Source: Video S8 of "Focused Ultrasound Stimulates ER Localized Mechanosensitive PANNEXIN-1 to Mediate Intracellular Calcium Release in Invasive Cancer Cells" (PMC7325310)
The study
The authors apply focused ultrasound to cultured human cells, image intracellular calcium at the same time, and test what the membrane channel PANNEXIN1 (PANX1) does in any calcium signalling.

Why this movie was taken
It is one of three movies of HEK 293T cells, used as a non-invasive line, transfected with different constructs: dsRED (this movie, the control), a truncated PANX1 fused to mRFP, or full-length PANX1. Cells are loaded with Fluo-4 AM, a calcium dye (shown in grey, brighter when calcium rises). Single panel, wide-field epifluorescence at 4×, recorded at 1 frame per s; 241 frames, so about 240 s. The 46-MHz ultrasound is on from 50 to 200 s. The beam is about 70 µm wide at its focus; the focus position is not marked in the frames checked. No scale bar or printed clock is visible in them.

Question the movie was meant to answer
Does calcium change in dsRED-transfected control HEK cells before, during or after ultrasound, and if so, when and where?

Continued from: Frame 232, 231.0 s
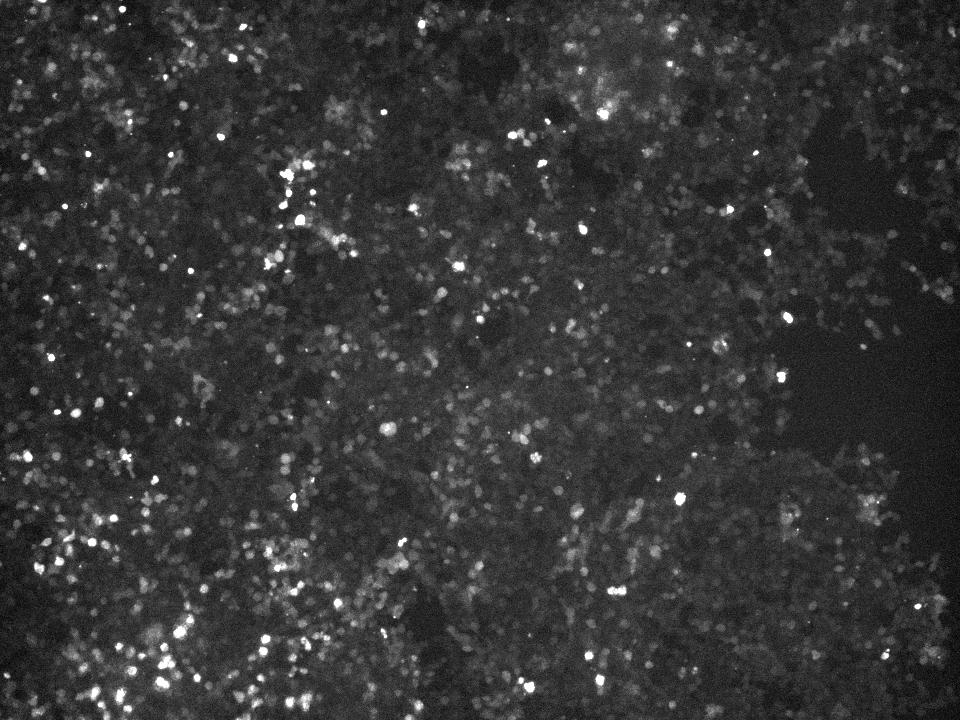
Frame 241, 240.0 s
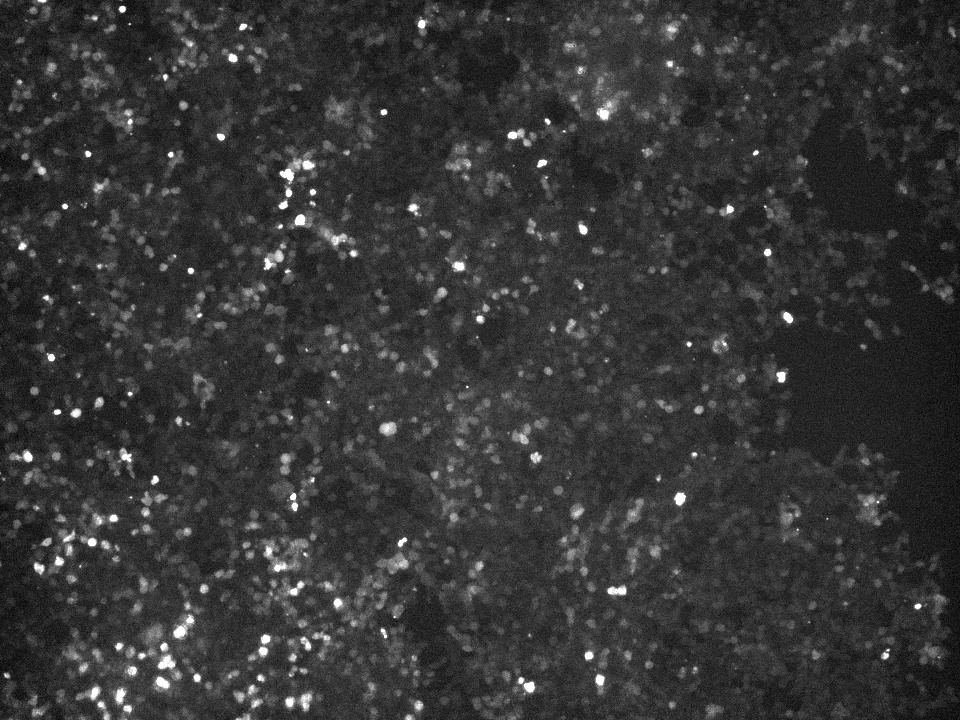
The HEK 293T sheet is quiet through the last 9 s, ending 40 s after the ultrasound stopped. No cell fires a clear new transient, and nothing spreads between neighbours. The rounded cell in the gap goes on losing Fluo-4 signal but is still above its resting level, as expected if pumps are slowly clearing its calcium. The blurred floating body now passes over the middle and veils the cells there, so a faint change beneath it would be missed.

For these dsRED controls, calcium does change, but cell by cell: a few single cells before ultrasound, more during it, mostly between about 80 and 140 s, and two just after it. None recruits its neighbours. These transients show that the dye reports calcium and that some cells can signal, so the absence of a wave points to a missing relay or trigger, such as too little ATP release or mechanically gated entry. The movie does not identify which, nor does it test responsiveness across the sheet with added ATP. Whether PANX1 is the limiting part depends on the matched movies with full-length or truncated channel.

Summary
Pumps in resting HEK 293T cells keep cytosolic calcium near 100 nM. Channel entry or IP3-driven store release can raise it, and released ATP can relay the rise through purinergic receptors. Fluo-4 reports the result.

The dsRED control sheet never produces a spreading calcium wave, before, during or after ultrasound. It is not silent. Before ultrasound, one cell fires briefly at about 5 to 17 s and another, beside the gap, fades from 12 to 50 s. From about 72 s, and mostly at 80 to 140 s, a dozen or so scattered cells fire single transients that rise in seconds and have half-widths of about 8 to 30 s. One cell near the middle fires twice, peaking at about 122 and 163 s. A resident rounded cell in the gap rises from 148 s, holds a plateau to about 205 s, then declines. Two cells fire at 200 to 210 s, just after switch-off.

The ultrasound also moves cells. Loose cells shift outward from a point near the middle of the sheet at 50 s, two are swept away (54 and 122 s), and the rest partly recoil at 200 s. This fits streaming along the dish.

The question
The movie answers most of it. Calcium changes in single control cells in all three periods, without a wave. Transients are more frequent during ultrasound: about 2 clear ones in the first 50 s against about 13 between 80 and 140 s. That comparison was chosen after seeing the events, so the rise in rate is suggestive.

The events do not begin at the apparent focus or progress outward. The focus can be inferred, because in the two other transfected HEK movies loose cells are pushed from almost the same point, and in Video S10 (by the listed order probably full-length PANX1) the earliest transients, at about 79 to 86 s, cluster there before many cells respond. The same search finds that wave and finds none here. Weak rises at 4× could be missed, bright cells are saturated, and dishes differ in density, so PANX1's role needs replicates.

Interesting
1. Streaming reaches the control cells, yet they do not relay. All 14 cells with the clearest shifts at onset moved outward, and the 8 clearest shifts at offset were inward. Delivery of force is therefore unlikely to be the missing step; trigger or relay is. Confidence is high for the motion and moderate for the inference. Tracer beads and added ATP would test it.

2. The scattered transients may be a weak answer to shear. In other work, about 5% of HEK 293T cells lacking Piezo1 still respond to ultrasound-driven shear (PMC7804118). Confidence is low to moderate; sham runs, repeated pulses and Piezo1 block would separate this from spontaneous firing.

3. Two cells fire together within seconds of switch-off, one about four cell diameters from the apparent focus. An off-response as membranes relax is possible. Confidence is low, with only two cells. Repeated on-off cycles would show whether it recurs.

